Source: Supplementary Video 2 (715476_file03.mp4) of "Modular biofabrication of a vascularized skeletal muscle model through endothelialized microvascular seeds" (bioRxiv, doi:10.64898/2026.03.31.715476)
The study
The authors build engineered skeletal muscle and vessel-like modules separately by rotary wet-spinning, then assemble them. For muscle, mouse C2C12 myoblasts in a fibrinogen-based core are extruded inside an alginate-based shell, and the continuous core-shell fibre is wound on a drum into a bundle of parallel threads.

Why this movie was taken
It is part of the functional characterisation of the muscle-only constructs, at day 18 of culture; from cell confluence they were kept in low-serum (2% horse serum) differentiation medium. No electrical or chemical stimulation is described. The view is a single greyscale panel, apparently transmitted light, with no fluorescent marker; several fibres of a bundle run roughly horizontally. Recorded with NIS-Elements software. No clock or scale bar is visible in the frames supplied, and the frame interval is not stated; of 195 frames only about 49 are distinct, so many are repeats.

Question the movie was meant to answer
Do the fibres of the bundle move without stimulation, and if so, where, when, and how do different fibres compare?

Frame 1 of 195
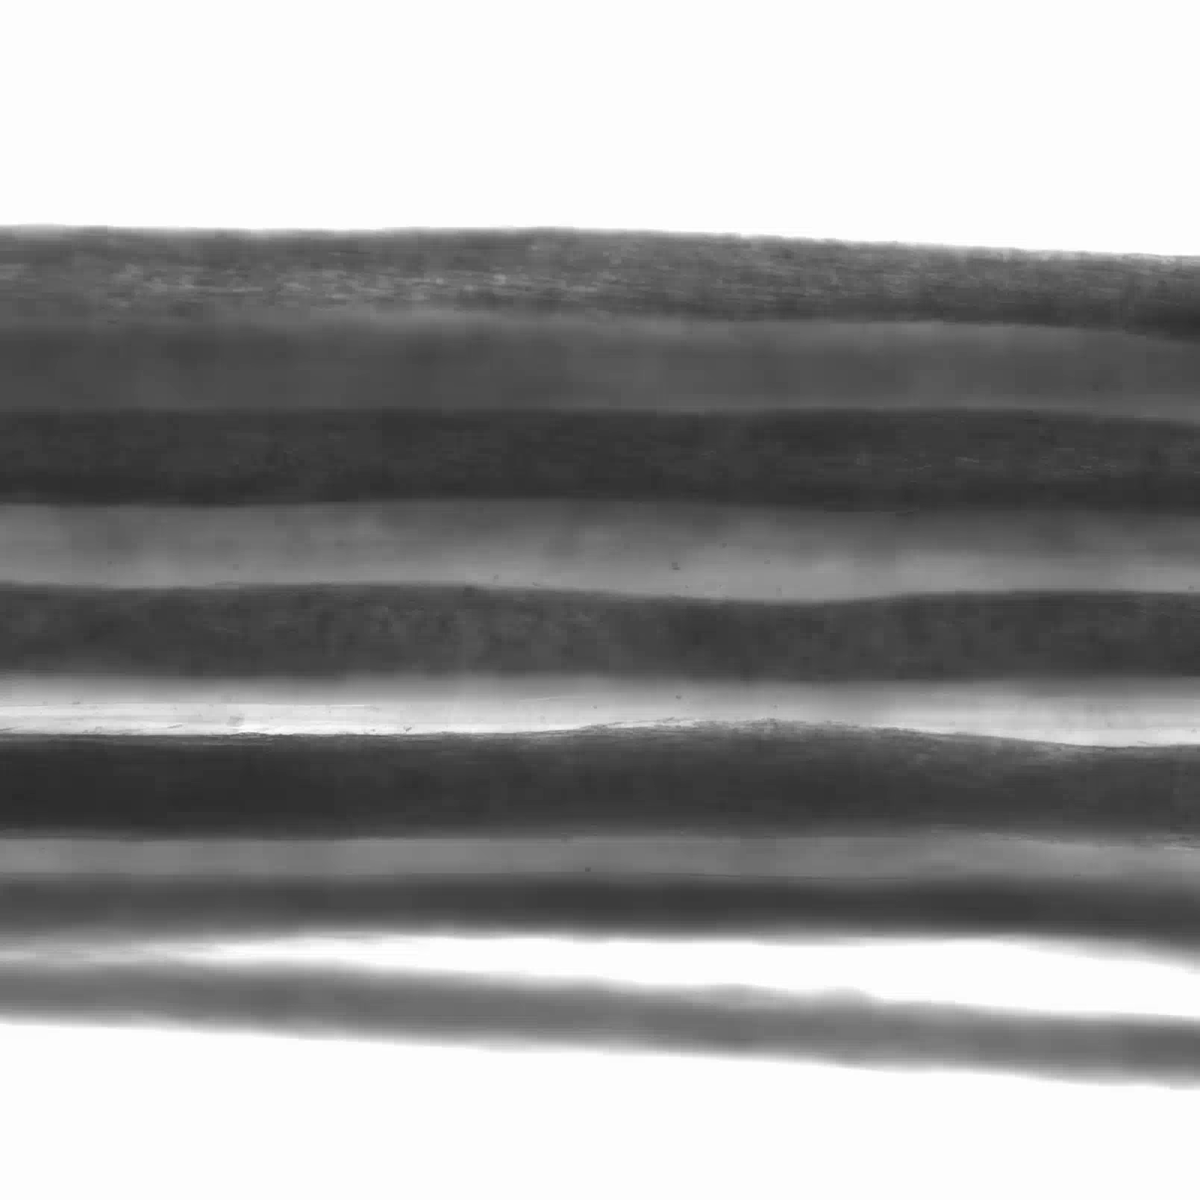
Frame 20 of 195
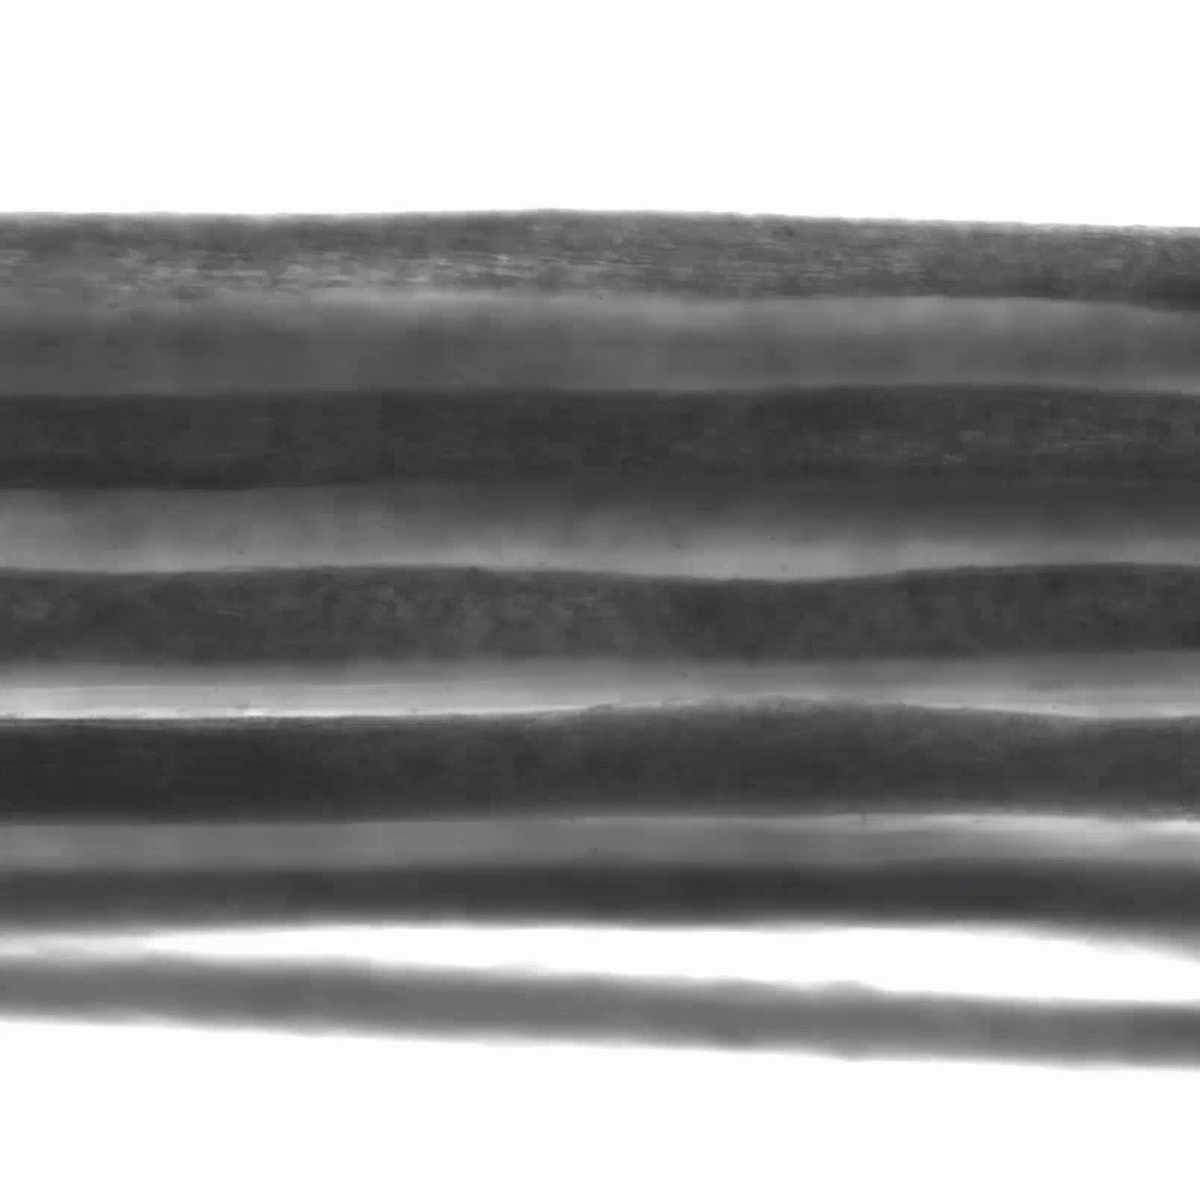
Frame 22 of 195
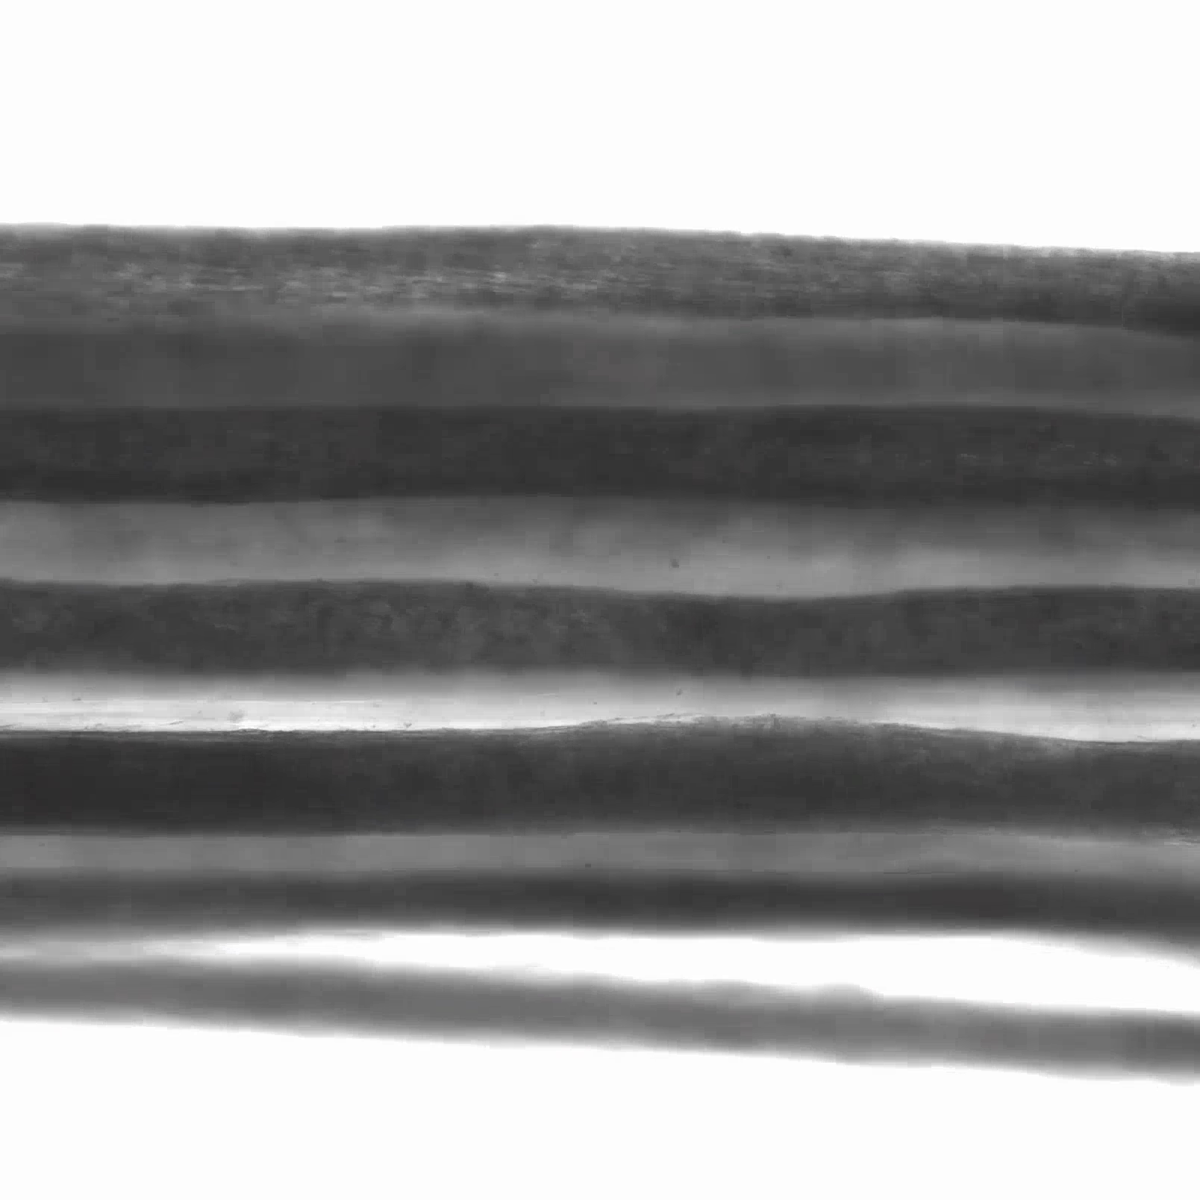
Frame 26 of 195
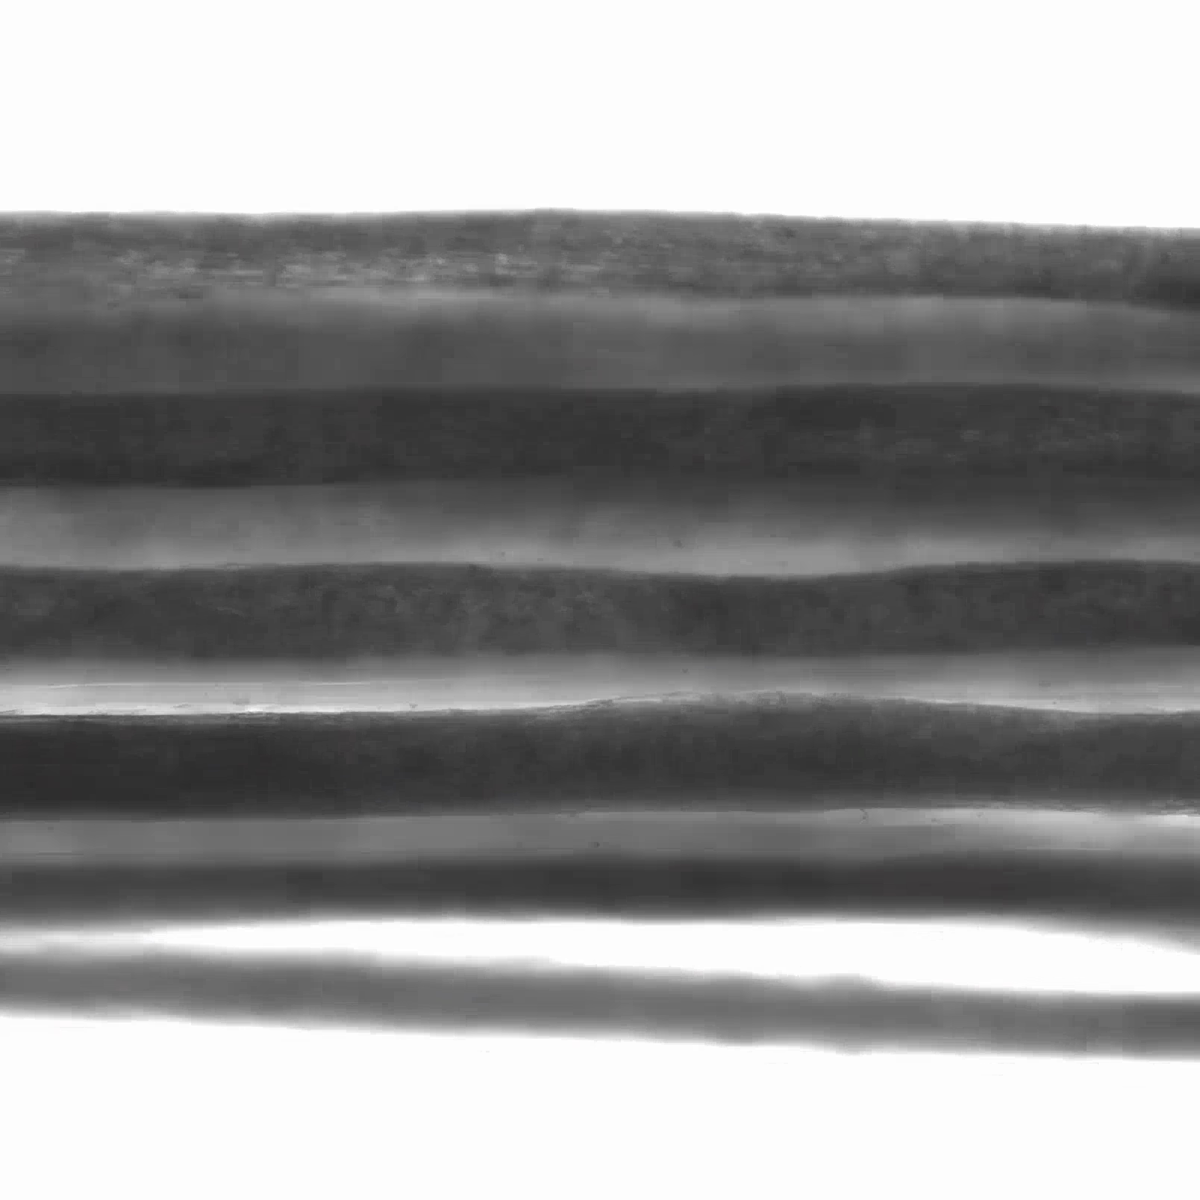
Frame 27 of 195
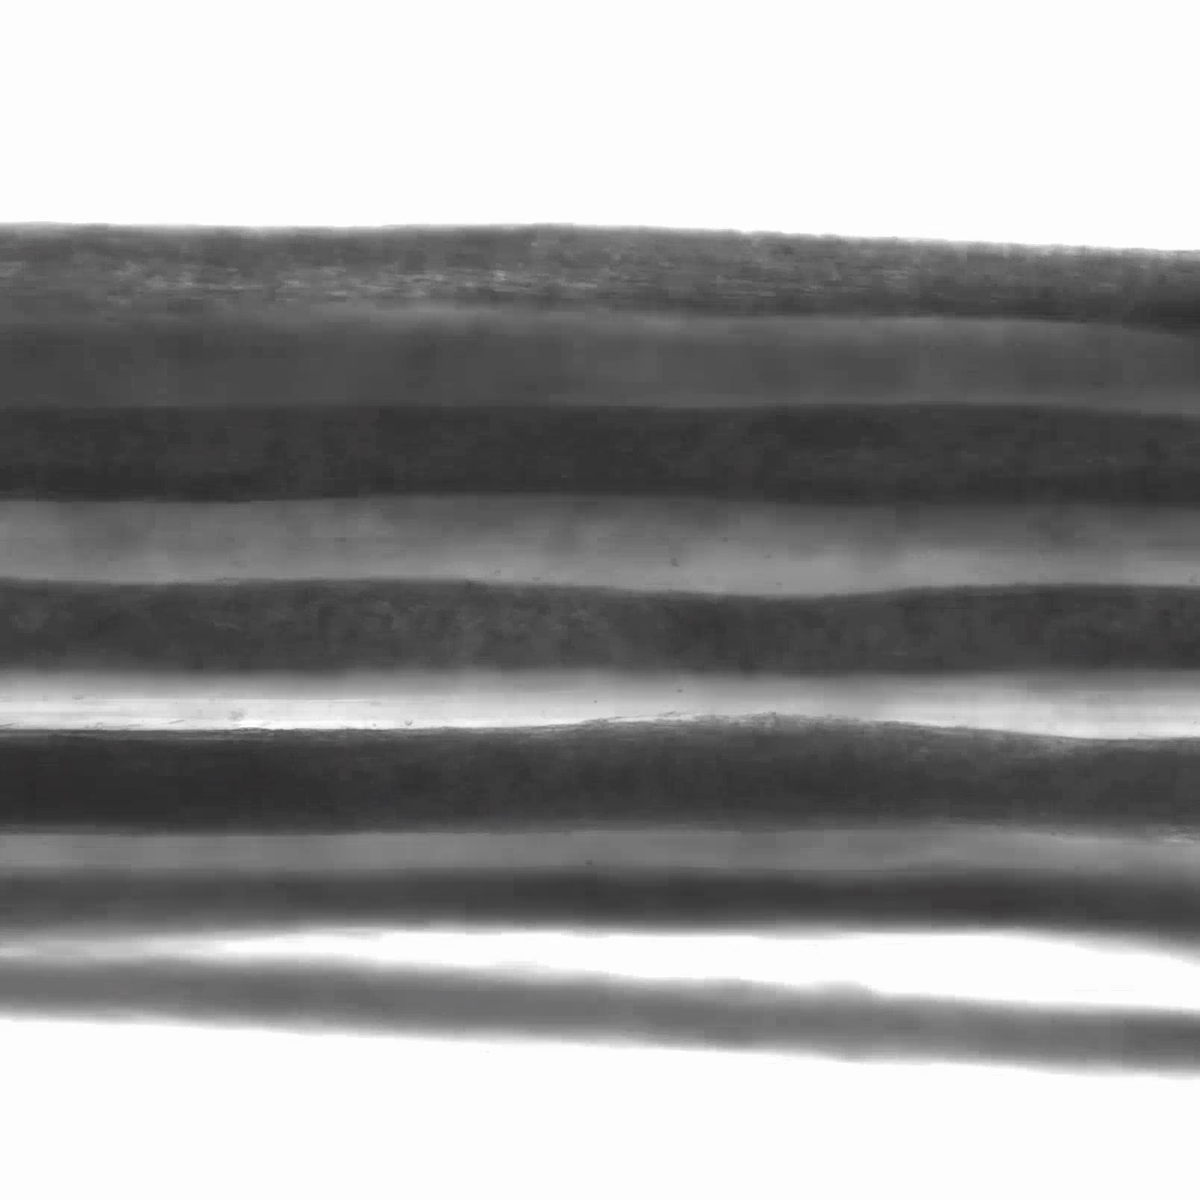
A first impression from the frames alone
Stillness, abrupt onset, single twitches, one fused pull and a return to twitches: real spontaneous onset, or an unreported stimulus or frozen opening?. Seen: the threads look unchanged in frames 1 to 18, then jerk at frame 20 and never return to a long rest in the frames shown. One sustained pull sits among otherwise brief twitches. Established knowledge: extended C2C12 cultures can contract spontaneously, but rest followed by low-rate twitches, a tetanus and more twitches is also the form of a common electrical stimulation test. No stimulation is described, so pacing is only an alternative. A frozen or padded video start could also create the apparent silence. If neither applies, a sudden switch from silence to bundle-wide rhythm is itself interesting, because it suggests a threshold or a newly recruited pacing group.

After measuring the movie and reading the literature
Muscle threads' rest, twitches and one sustained pull
In one lab-grown mouse muscle bundle filmed once, the threads lie almost still for about a second, then twitch, hold one long pull and go back to regular twitching; the paper already plots this sequence, and its longer trace shows earlier movement, so the movie's quiet start is a pause and not the first movement.

Whether this bundle moves by itself cannot be tested from the movie: there is no stimulator log, drug, calcium record or second bundle. What can be tested is whether the sequence is real, what its rhythm allows, and whether the paper already shows it.

The sequence is real. All 195 frames are distinct, so the opening is not a copied still. After a small settling, the four upper fibres stay within about 0.15 px (sd) until frame 19, then 4 of 4 jump 14-21 px at frame 20. Three twitches, one notched hold and 31 twitches follow. The hold is 1.54-1.61 times the twitch in 4 of 4 fibres. It resembles a briefly fused contraction; that is inference.

All six threads move in 35 of 35 events. The four upper fibres start in the same frame in 33, but all six do so in only 14, because the lower two are often one frame late. This speaks against strict synchrony, though camera readout or mechanical lag could explain it.

The rhythm evidence is mixed. One fixed period cannot fit the 31 post-hold twitches, nor the early part alone, and the mean interval lengthens from 4.40 to 5.02 frames. But the last 17 twitches do fit a fixed period, so a stimulator whose rate changed is not excluded.

A further test went against simple local contraction. Tracking along the threads recovers a synthetic 1% shortening in 4 of 4 fibres, yet the two best-tracked real fibres show no shortening in view; the other two were tracked too poorly. The bundle is made as a ring, so the visible motion may be a pull from elsewhere. Which fibres are active is unresolved.

The quiet start is not a first awakening. Supplementary Figure 1 plots about 17 s for five fibres, with movement in the first second and an event near 4.9 s before the run at about 8.6 s. At an inferred 16 frames per second, the movie starts at about 7.4 s of that trace. Those earlier events could be contraction or disturbance.

The paper reports the sequence in text and labels it in Figure 3. The nearest independent paper opened reports spontaneous C2C12 contraction from about day 10 on soft gelatin. What is left is measurement only: the slowing, the lag and the missing in-view shortening. I put spontaneous activity at about 80%, pacing at about 10% and handling or disturbance at about 10%. Recording without electrodes, with sodium-channel block and calcium imaging along the whole ring, would decide.

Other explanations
1) Unreported electrical pacing, about 10%. For: form of the sequence; last 17 twitches compatible with a constant period and last 14 exactly 5 frames apart to frame resolution; the group cites its own electro-mechanical stimulation work (title only). Against: all 31 post-hold twitches (range 4.07 frames) and frames 50-85 (1.34) reject one period; 80-130 (1.14) also does, though only by 0.14 frame; earlier irregular plotted events; no stimulation found by search of text and supplement and no electrodes in the culture images in Figs 1-2, which are not the recording set-up. A hand-driven or changing stimulator is not excluded.
2) Frozen or padded opening: excluded for this file as decoded, 0 of 194 neighbouring pairs identical.
3) Stage, dish or medium disturbance, or a run triggered by handling, about 10% together. Against direct disturbance: fast rise, slower decay, a maintained hold and differing amplitude and tilt between fibres. It remains plausible for the plotted motion at 0.2-1.1 s and 5.5-7.7 s.
4) First-ever threshold switch: not supported if the earlier plotted events are contractions; their nature is untested.
5) Each visible fibre active versus one off-screen pull: the shortening test favours shared transport for fibres 3 and 1; fibres 2 and 4 gave mixed, poorly tracked values. Not resolved.

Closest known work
Nearest: the source paper itself (opened): same recording and same sequence; what is left is measurement only (period slowing, one-frame lag of lower threads, no in-view shortening in fibre 3). Nearest independent paper opened: PMC7411013 (passages): C2C12 on soft gelatin contract spontaneously from about day 10, with more concerted contraction on softer gels; a 2D sheet, and no rest-hold-run sequence in the passages read. PMC4337710 (passages): human 3D myobundles twitch spontaneously; tetanus there is evoked. PMC7064368 (passages): 3D muscle strips co-cultured with neurons contract rhythmically before stimulation. PMC7933978 (passages): same approach; mentions earlier printed myofibres that contract spontaneously. PMC10640616 (not opened, abstract): calls C2C12 spontaneous activity negligible, a contrast.

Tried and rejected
Duplicate and splice test: no identical neighbours, no near-duplicate pair reaching past frame 19. Constant-period test: came out against one period for the whole run but allows one for the last 17 twitches, so my earlier statement that rhythm argues against pacing is narrowed to the early part. In-view shortening test: synthetic 1% recovered, but fibre 3 and fibre 1 show none; fibre 2 slopes -0.10 to -1.54% and fibre 4 -0.06 to -1.82% used as few as 7 of 29 patches and were not interpreted. Six-thread synchrony: same-frame onset in only 14 of 35 events, against strict synchrony; rolling readout, mechanical lag or true delay could each explain it. Background brightness is saturated at 253, so no flash or stimulus artefact could be sought there.

